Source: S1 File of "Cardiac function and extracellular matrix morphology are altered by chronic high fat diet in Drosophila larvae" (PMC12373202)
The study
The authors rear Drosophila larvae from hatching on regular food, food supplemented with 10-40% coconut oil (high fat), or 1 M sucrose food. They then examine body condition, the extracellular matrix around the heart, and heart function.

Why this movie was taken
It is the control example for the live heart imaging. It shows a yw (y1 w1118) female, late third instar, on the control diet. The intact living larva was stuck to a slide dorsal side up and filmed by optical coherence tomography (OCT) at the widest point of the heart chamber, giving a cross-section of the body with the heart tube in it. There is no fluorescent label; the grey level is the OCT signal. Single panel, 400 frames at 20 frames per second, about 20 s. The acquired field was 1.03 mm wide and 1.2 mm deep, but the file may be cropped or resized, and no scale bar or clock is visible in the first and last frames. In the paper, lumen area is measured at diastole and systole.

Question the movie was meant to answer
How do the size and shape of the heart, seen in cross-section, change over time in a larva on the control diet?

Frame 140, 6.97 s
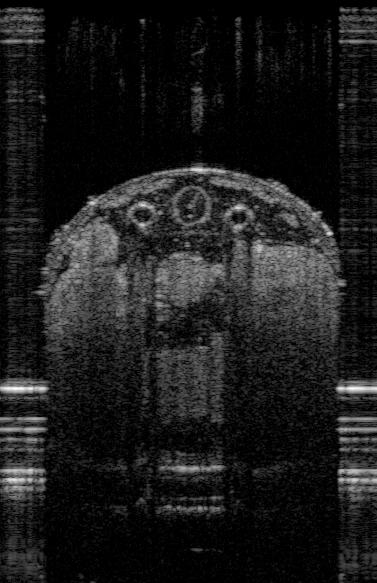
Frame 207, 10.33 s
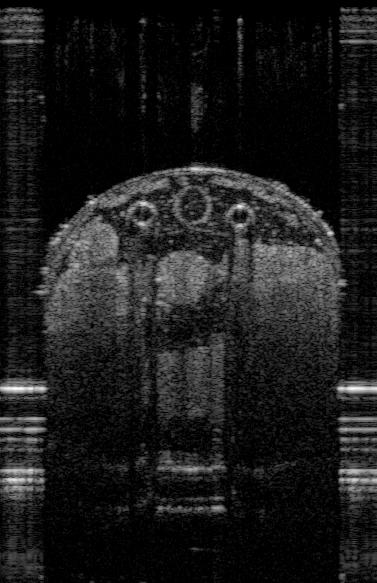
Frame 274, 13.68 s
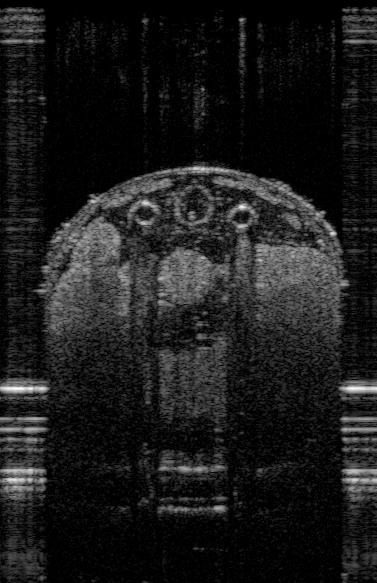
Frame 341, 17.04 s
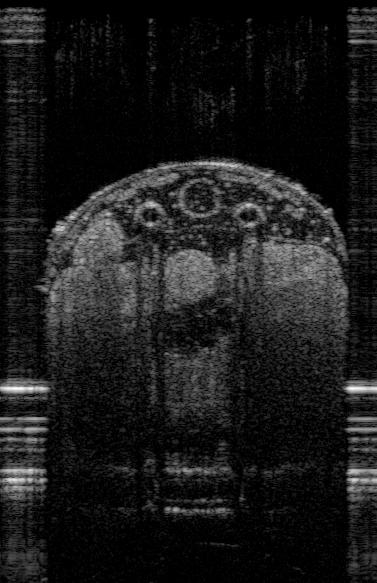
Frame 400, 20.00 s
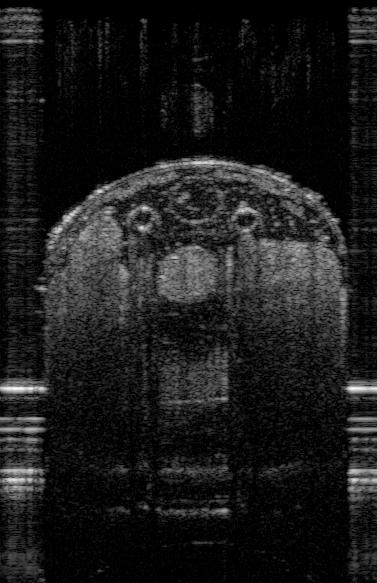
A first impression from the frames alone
The systolic heart changes from an upright oval to a circle after a body movement, without a change of beat rate. Seen: end-systolic profiles are upright ovals at 0.30, 3.66 and 13.68 s but nearly circular at 17.04 s. The body wall rises and the organs slide sideways from about 13.2 s. Earlier measurements gave an area ratio falling from about 2.7 to 2.35 with the beat still 0.30 s. Inference: posture or suspension tension may set heart shape and apparent stroke independently of cardiomyocyte contraction, or the section has moved to a neighbouring plane. Either would give within-animal variation in the lumen areas that the study compares between diets.

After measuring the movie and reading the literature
Contracted heart looks wider after the larva shifts
In one living fly larva, all 15 fully contracted heart outlines traced late in the movie were wider for their height than any of the 43 traced before the body moved, with the beat rate unchanged, but one fixed imaging slice cannot tell real deformation from viewing a neighbouring part of the heart.

The test that would settle the cause, a volume scan across the movement, does not exist, and the posture never reverses. Only the change of shape is seen; its cause is inferred.

That change is real in this one larva. Tracing the heart wall in every frame gives a systolic height/width of 1.10 in 43 beats before the body moves and 0.97 in 15 usable beats from frame 300. All 15 lie below the earlier minimum. Raw wall positions, averaged images and frames matched for area agree. The heart mostly widens, while the beat stays at about 0.30 s. The change in area is weaker: the area ratio goes from 2.62 to 2.28, but only 6 of 15 systolic areas exceed the earlier maximum. 'Oval' and 'circle' depend on an unknown pixel scale; the relative 12% drop does not.

The movement is more than a sideways slide: the slide line stays put while the body apex climbs and the tracheae move apart. Shape seemed to follow the climb closely (rho 0.91), but most of that is shared drift. Once the trend is removed the link is 0.48, and from frame 300 it reverses sign. A small earlier drift left the shape unchanged.

Is it a new plane? From frame 300 the gut texture over 30 frames falls to the level of unrelated texture, and stretching up to 6% cannot mimic this. That favours different tissue in the slice, although gut can move by itself. Against it, much of the shape change came before the sharpest texture break near frame 330. Widening of the heart by about as much as the tracheal spacing fits real stretch, but the gaps between heart and tracheae hardly changed. I put plane shift at about 50% and deformation at about 40% as the larger part.

Neither other movie contains a body movement. One of them varies by about 11% in a crude shape measure anyway, so it is a weak control. The passages, Fig 7 and S2 Fig of the source paper do not report the effect. The nearest work links larval movement to heart pausing (PMC3003684); others warn of movement in such recordings (PMC10710430) or describe deformable heart suspension (PMC10822924).

The area drift is about a tenth of the female control-to-20%-fat difference in Fig 7, so it does not threaten that result. It is a modest caution about judging heart shape from one fixed slice.

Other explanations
1. Real deformation by posture or suspension (about 40% as the larger part).
FOR: shape changes before the strongest texture loss; systolic width gains about 3.5-4 px as tracheal separation gains about 3.5 px; beat-linked vertical tracheal motion grows from 3-4 to 6-7 px; alary muscles deform in crawling larvae.
AGAINST: heart-to-trachea gaps hardly change (systole 31.9/31.1 to 30.9/31.5 px). The apex-height correlation from frame 264 (rho 0.91, 20 beats) is mostly shared drift: shape against time gives -0.92, and after detrending the apex link is 0.48, with sideways position equally good (-0.57); from frame 300 the detrended apex link is -0.44, the wrong sign. Within the quiet period shape does not follow apex height (-0.14, 43 beats), and a small earlier sideways drift of about 2.5 px left shape unchanged (1.098 v 1.108).
2. Weaker contraction independent of posture (about 5%). FOR: slightly larger systolic area. AGAINST: onset with movement, constant rate.
3. Segmentation, sampling or display artefact (about 5%). AGAINST: raw peaks, phase averages and area-matched frames agree; fixed slide line; tracheal shape changes at most 0.08, mostly before the movement.
4. Squeezing by the gut: disfavoured, as gut depth below cuticle rises from 87 to 90-92 px.

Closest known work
Nearest: PMC3003684 (opened): larval OCT; heart pausing and slowing are associated with body movement. Same: cardiac readout linked to movement. Differs: rate and en-face views; here rate is constant and cross-sectional shape changes.
PMC10710430 (opened): larval movement may obscure the heart; advises repeats and fine-tuning location. Differs: no measured shape change.
PMC10822924 (opened): alary muscles deform in crawling larvae. Differs: no lumen measurement in passages read.
PMC4565115 (opened): A7 imaged for consistent measurement. Supports position sensitivity.
PMC6447591 (not opened; abstract): OCT chamber segmentation.
Left as new: only a measured within-recording change of systolic shape around a movement, in one larva, cause unknown.

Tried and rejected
- False troughs at frames 289 and 386, dropped.
- Sampling aliasing: rejected for shape by area matching, not fully for area.
- Tracheal roundness to fix pixel aspect: inconclusive.
- Return of shape with posture: sideways position partly returns (about 10.5 to 6.6 px) while shape keeps falling, but apex height never returns.
- Apex height as the driver: weakened by detrending.
- First texture test could not separate stretch from shift; a stretch-tolerant version rules out uniform stretch up to 6% for the gut, but not gut motion or complex deformation.
- Lumen thresholding in S2 and S3 Files: too noisy.
- Literature searches on posture, preload and larval heart shape found no direct report.

